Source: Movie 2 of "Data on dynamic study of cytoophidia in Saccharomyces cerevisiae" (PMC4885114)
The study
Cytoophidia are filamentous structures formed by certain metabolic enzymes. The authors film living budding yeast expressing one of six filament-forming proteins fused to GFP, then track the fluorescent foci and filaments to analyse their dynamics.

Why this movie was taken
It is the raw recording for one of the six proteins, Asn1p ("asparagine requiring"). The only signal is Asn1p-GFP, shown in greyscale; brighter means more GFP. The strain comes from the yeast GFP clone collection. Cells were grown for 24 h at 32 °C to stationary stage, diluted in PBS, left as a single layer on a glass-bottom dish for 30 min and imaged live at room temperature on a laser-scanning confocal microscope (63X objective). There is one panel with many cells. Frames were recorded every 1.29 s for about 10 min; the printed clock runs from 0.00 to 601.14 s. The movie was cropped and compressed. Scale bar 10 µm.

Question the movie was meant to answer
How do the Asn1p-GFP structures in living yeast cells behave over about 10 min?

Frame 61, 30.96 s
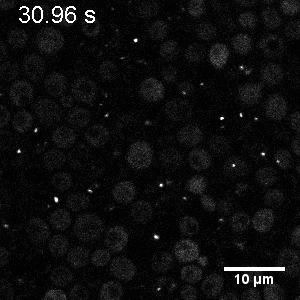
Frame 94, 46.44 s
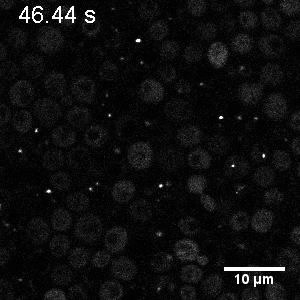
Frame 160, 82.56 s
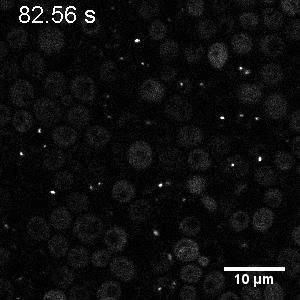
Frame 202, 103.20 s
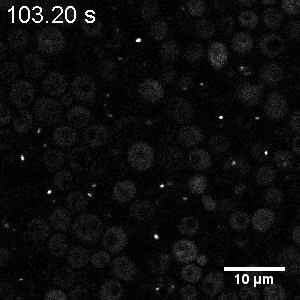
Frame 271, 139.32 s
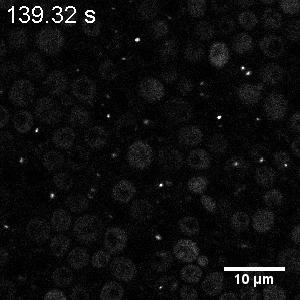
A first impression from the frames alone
Two separate Asn1p bodies turn together around the vacuole, as if carried by one hidden organelle. Seen (notes): both members slide the same way round a dark compartment. The joining line turns by 40–80° while spacing mostly stays about 1.2–2.0 µm, and the motion later reverses. The left pair moves at 31–46 s and 170–178 s; the other moves at about 191–223 s. The dark compartments and neighbouring cells' vacuoles do not turn visibly. Established: Asn1p can form a cytoplasmic and a nuclear cytoophidium in one cell (PMC6221361). Inference: free wandering would not keep two bodies in step, so a nucleus rolling in the perivacuolar crescent, or another shared tether, may carry them. That would make the cytoophidia reporters of organelle rotation in starved cells. A host spinning in place remains the main rival.

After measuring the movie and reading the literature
Protein bodies turn together; cell may turn
In two starved yeast cells, separate Asn1p bodies turn together around a dark, probably vacuolar, compartment for much of ten minutes; the likeliest but untested cause is that the loosely settled cell itself turns, rather than a rolling nucleus.

The cause is not settled: the needed test, a mark on the cell wall, is absent from these movies, and no wall was seen turning. What is settled is the motion.

Starved yeast gather the enzyme Asn1p into bright bodies. The first reader saw two pairs turning round dark compartments and suggested a rolling nucleus. In both named cells (2 of 2) the joint turning is real. After repeated frames were removed and drift checked, angle-time plots show parallel tracks with reversals through much of the film. In the right cell the bodies stay about 62 degrees apart while their mid-direction covers roughly 54 to 232 degrees. Ten-second displacements correlate at 0.84 and 0.88; shifted data never exceeded 0.28.

The left cell also holds a faint third body. The outer two lie 160 degrees and 3.0 um apart as the set turns, too wide for one nucleus of about 2 um. One Gdb1p cell has two bodies 175 degrees apart that also turn together. In those two cells a nucleus is an unlikely carrier; in the right Asn1p cell it is not excluded. Of six hand-picked cells in three other movies, one turned clearly, one weakly, one failed its test, two were still and one was unclear.

I favour turning of the whole cell, at about 60%. Cells lay in PBS with no coating described. The right pair's rotational diffusion is near that of a cell-sized sphere in water (inference). One of four diffuse cells viewed closely shows its vacuole moving round it. Starved cytoplasm is reported stiff.

Much speaks against it. The turning slows at longer lags. The orbit centre hardly moves. Nineteen of 29 diffuse cells turned 60 degrees or less. Fixed cells showed immobile bodies. The vacuole's change of side is largely a masking effect, sharpness in the spot-locked average rose in one cell but fell in the other, and neither jitter nor dimming gave support. Rotation of the vacuole and its layer inside a fixed wall remains at about 22%.

The source paper tracks each body separately, and both its figures show single-body measures. The nearest paper, PMC4920916, reads them as sub-diffusion in crowded cytoplasm. What is new is the joint turning in these cells. If the host turns, some published diffusion includes its rotation; how much was not measured. Firmly held cells with wall and vacuole marks would decide.

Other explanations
1. Vacuole, or vacuole plus its surrounding layer, rotating inside a fixed wall: about 22%. For: stable orbit centre, radius about 1.4 um round the dark compartment, most neighbours turn little, CTP synthase reported at the vacuole (PMC12934586). Against: energy-depleted cytoplasm reported stiff with reduced organelle motion (PMC4850707). Not separable from whole-cell turning without a wall mark.

2. A nucleus rolling in the perivacuolar crescent: about 8%. For: Asn1p makes cytoplasmic and nuclear filaments (PMC6221361); the right pair alone, 1.5 um apart, would fit and is not excluded. Against: left trio (3.0 um) and Gdb1p pair (175 deg).

3. Independent bodies kept in order by crowding on one track: about 7%. Against: r=0.84-0.88, null maximum 0.28. For: relative scatter is not zero. A single-file simulation was not run.

4. Different cells, drift or repeated frames: about 3%. Against: same orbit circle, drift below 0.7 px, repeats removed.

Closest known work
Nearest: PMC4920916 (passages opened). Same lab and recording method; single bodies tracked, read as sub-diffusion in crowded cytoplasm, with a caveat on growth phase. It used agarose 'to avoid movement of the cells' for other slides. Left as new: joint turning of bodies in one cell, and that host rotation may enter the MSD.
PMC6221361 (passages opened): cytoplasmic plus nuclear Asn1p filaments, fixed cells in agarose; no dynamics.
PMC4850707 (passages opened): organelle and particle motion falls in energy-depleted yeast, cells held by concanavalin A; no rotation in passages read.
PMC12934586 (passages opened): Ura7 CTP synthase at the vacuole; no turning in passages read.
PMC11751279 (passages opened): live docking and growth of cytoophidia; no rotation in passages read.
PMC8022725 (abstract only): Asn1 overexpression gives a multi-dot structure.
Searches for nuclear, vacuolar or whole-cell rotation found no match; absence from ten keyword searches is weak evidence.

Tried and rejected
- Vacuole-hole position as proof of co-rotation: mostly reproduced by a static control with the same mask. The sharper spot-locked average (variance 0.70 against 0.52 lab, right) points the same way, but the left cell gave the opposite (0.66 against 0.82).
- Centroid jitter around the Acc1p locking: no change.
- Joint dimming of the right pair: r=-0.21.
- Gdb1p three-body cell: correlations -0.37 to 0.17.
- Left-pair rotational diffusion: inflated by switching between bodies; not used.
- Angular registration of weakly textured cells: unreliable.
- Not run: single-file simulation; systematic count of multi-body cells; test of Glt1p and Pfk2p. No calls remain.

